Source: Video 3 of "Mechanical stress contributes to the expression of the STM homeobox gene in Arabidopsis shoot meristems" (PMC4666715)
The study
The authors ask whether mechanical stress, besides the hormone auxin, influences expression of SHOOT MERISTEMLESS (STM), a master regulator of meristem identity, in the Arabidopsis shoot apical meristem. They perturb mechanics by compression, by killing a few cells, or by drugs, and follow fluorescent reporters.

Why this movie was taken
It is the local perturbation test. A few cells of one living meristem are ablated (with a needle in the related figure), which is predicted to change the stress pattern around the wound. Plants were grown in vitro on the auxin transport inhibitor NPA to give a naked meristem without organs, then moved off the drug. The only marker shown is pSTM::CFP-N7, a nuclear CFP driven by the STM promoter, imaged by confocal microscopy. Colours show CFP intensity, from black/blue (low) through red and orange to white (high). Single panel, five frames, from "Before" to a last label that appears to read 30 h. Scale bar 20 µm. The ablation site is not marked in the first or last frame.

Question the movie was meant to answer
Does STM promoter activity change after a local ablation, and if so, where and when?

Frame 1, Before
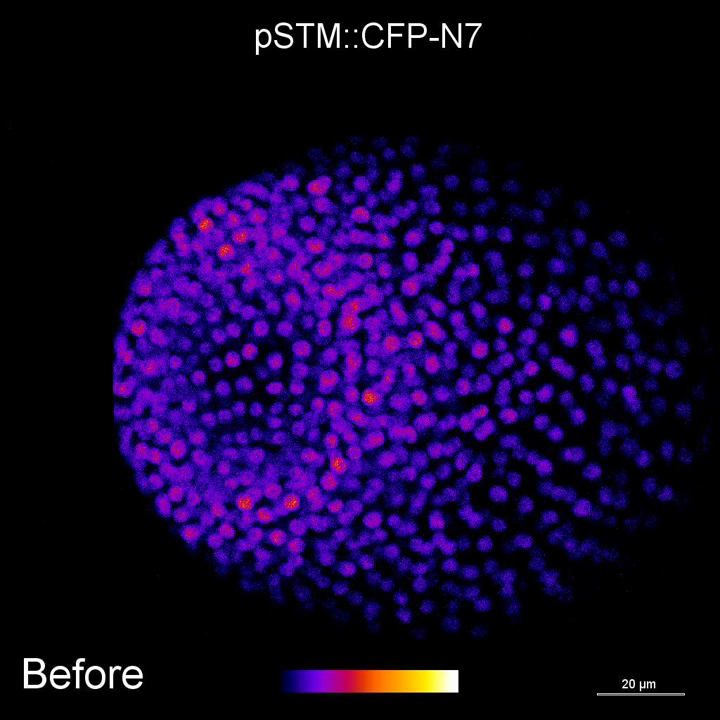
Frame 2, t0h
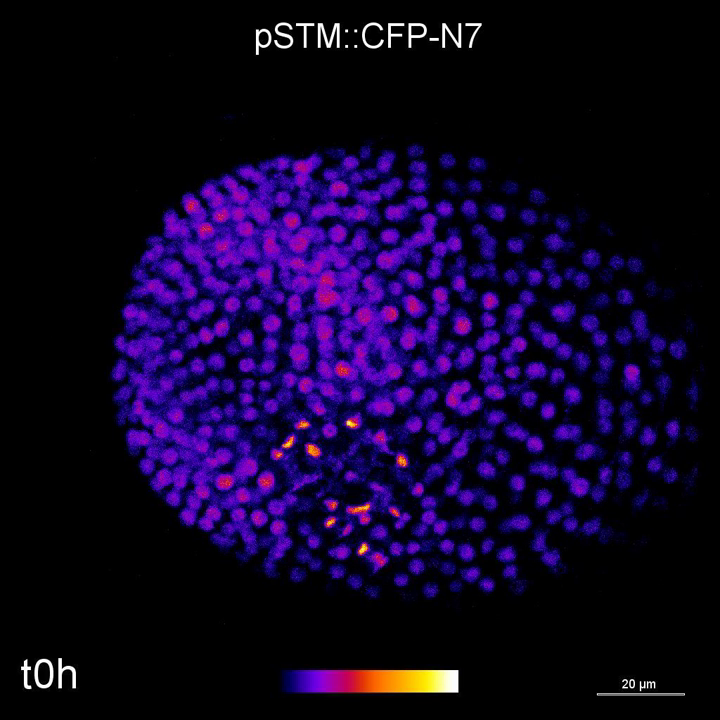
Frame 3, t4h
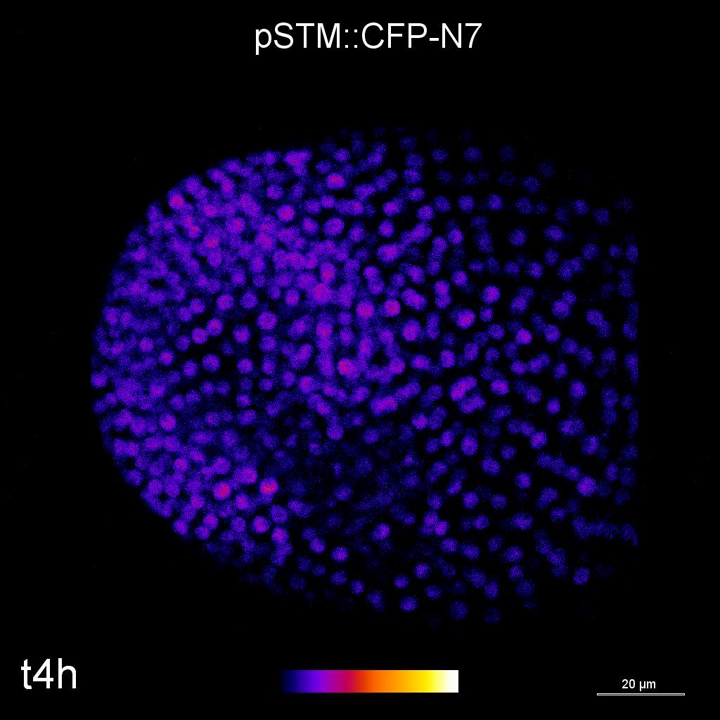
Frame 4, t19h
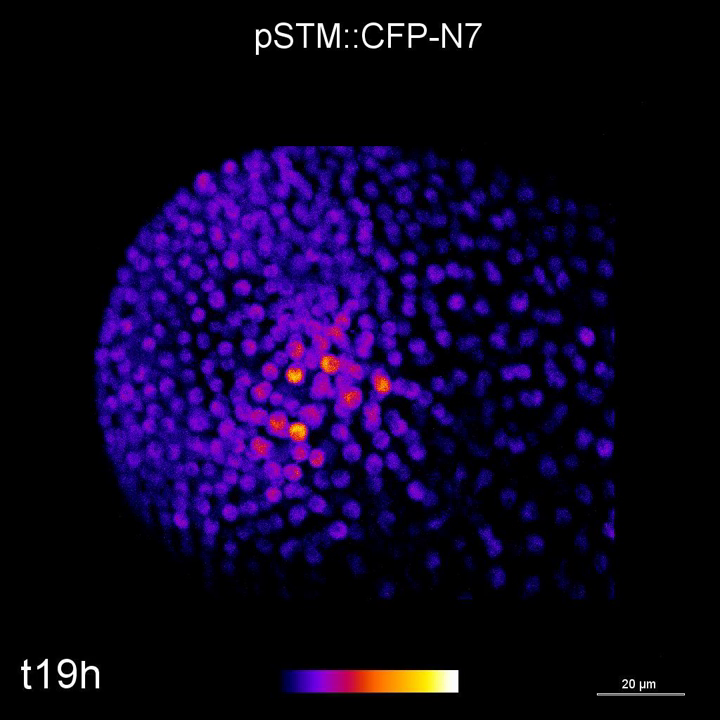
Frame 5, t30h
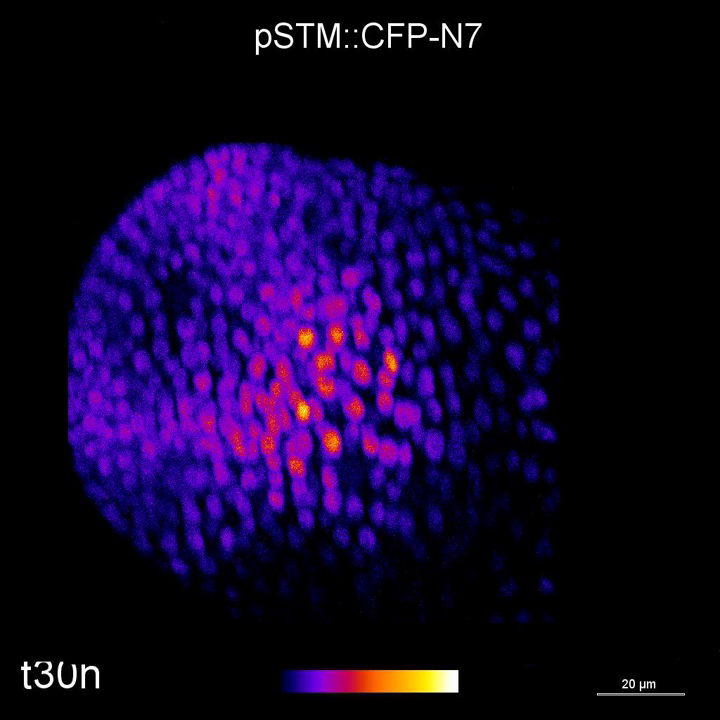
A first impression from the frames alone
Delayed STM promoter rise on only one side of a wound. Seen: no ring of brighter nuclei at 4 h; by 19 h a cluster of full-sized strong nuclei lies on the summit-facing side, while the stemward side stays dim, still so at 30 h. Known: a hole in a tensioned skin should redirect tension around its whole edge. Inference: stress alone does not set the response. It may need meristem competence, or stress may be unequal on a curved dome, or auxin may fall more on one side. Depth may deepen the dimness of the flank.

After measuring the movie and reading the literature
A plant-tip wound switches on STM one-sidedly
About a day after a few cells of one plant's growing tip were killed, the stem-cell gene STM became more active on the wound side facing the tip, with no rise seen on the side facing the stem; the authors already report this and suggest that stem-side cells are no longer able to raise the gene.

First, what could not be tested: there is no depth correction, no constitutive marker, no cell tracking and no measure of stress, auxin or competence in this movie, and it shows one meristem.

A wound in a tensioned skin should redirect tension around its whole rim. The first reader saw STM promoter activity rise late and on one side. The pixels agree. Strong nuclei numbered 10 of 417 before wounding, 0 of 383 at 4 h, 11 of 335 at 19 h and 26 of 300 at 30 h. The 19 h number is no larger than before the wound; the change is that they are clustered and brighter, with a maximum of 159 against 101. All 11 and all 26 lie on the summit-facing half, wherever I placed the wound centre. The summit octant went from 44 to 30 to 69-88; the mirror-image box on the unwounded side stayed near 48-50 from 4 h on. So the rise is real and local.

Three measurements cut against a tidy story. The 'up' octant, already bright at 67, reached only 54-79 at 19 h. The stem-axis octant started as high as the summit octant (42 against 44), so low starting STM does not explain its silence. It then fell to 18-27, further than an unwounded stem flank (32.5 to 28), which suggests that depth, rotation or different cells entering the sector add to the dimness. I can say that no rise is seen there, from 6-8 nuclei at 19 h, not that STM fell.

Competence, meaning that cells turning into stem can no longer raise STM, remains the best explanation, at about 65%, and is inferred. Optical loss and unequal stress come next; the authors' own sketch draws stress arcs mainly on one side. Auxin loss is less likely: the auxin sensor responds in all eight sectors, unevenly, in another plant, and pin1-6 wounds induce STM without that sensor change. A second STM reporter movie is also uneven, but its direction cannot be read. Ablation figures for other genes show that PID and CUC1 do not respond and that CUC3 does.

None of this is new. The paper states that induction was 'not homogeneous around the ablation site' and 'never induced at the base of meristem', offers competence as the reason, and prints the frames to 19 h in Figure 5E. It does not plot response by angle. The nearest other paper opened, PMC2957402, concerns PIN1 and microtubule orientation at wounds. I score the finding low: correctly seen and already published; its cause is untested here.

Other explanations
(1) Depth, tilt or cell displacement as the main cause of the one-sidedness (about 15%): the stemward and lower sectors lose both nuclei and brightness. It cannot create the absolute summit-side rise or explain the flat mirror box. (2) Unequal stress on a curved dome (about 13%): Figure 5D draws arcs mainly on one side of the wound; stress was not measured. (3) One-sided auxin loss (about 4%): in Video 5 DII-Venus rises in 8 of 8 sectors by 24 h but unevenly (31-88); pin1-6 meristems induce STM without DII-Venus (n = 10). Different plants, so not excluded here. (4) Ordinary boundary formation after NPA (about 2%): a control forms a boundary by 48 h; the paper reports consistent wound induction (n = 16 text, >30 legend). (5) Wound jasmonate (about 1%): 10 of 14 plants showed no significant STM induction, 4 of 14 slight fluctuations; it does not explain the side.

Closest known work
PMC4666715 (source, opened): same movie, delay, one-sidedness and competence explanation. All that is left is an octant measurement around this one wound. PMC2957402 (Heisler 2010, opened by passages): microtubules reorient circumferentially after ablation and PIN1 begins to shift within 2 h; it concerns polarity, not STM. Searches showed nothing closer; other hits were not opened.

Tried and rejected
Ring at 4 h: 0 of 383 strong nuclei; the same measure finds 11 of 335 at 19 h. Debris as induction: fragments vanish by 4 h. Global gain change: mirror side stays flat after 4 h. Wrong wound centre: five centres at 19 h and four at 30 h give the same side. My first 'stemward' quadrant pointed opposite the summit rather than along the stem; repeated with a stem-axis octant, same conclusion, but the starting levels then no longer differ. Video 4: GFP high in three of eight sectors at 41 h (55-111), 0-5 in the rest; direction cannot be assigned. Tracking from 4 to 19 h was not attempted.

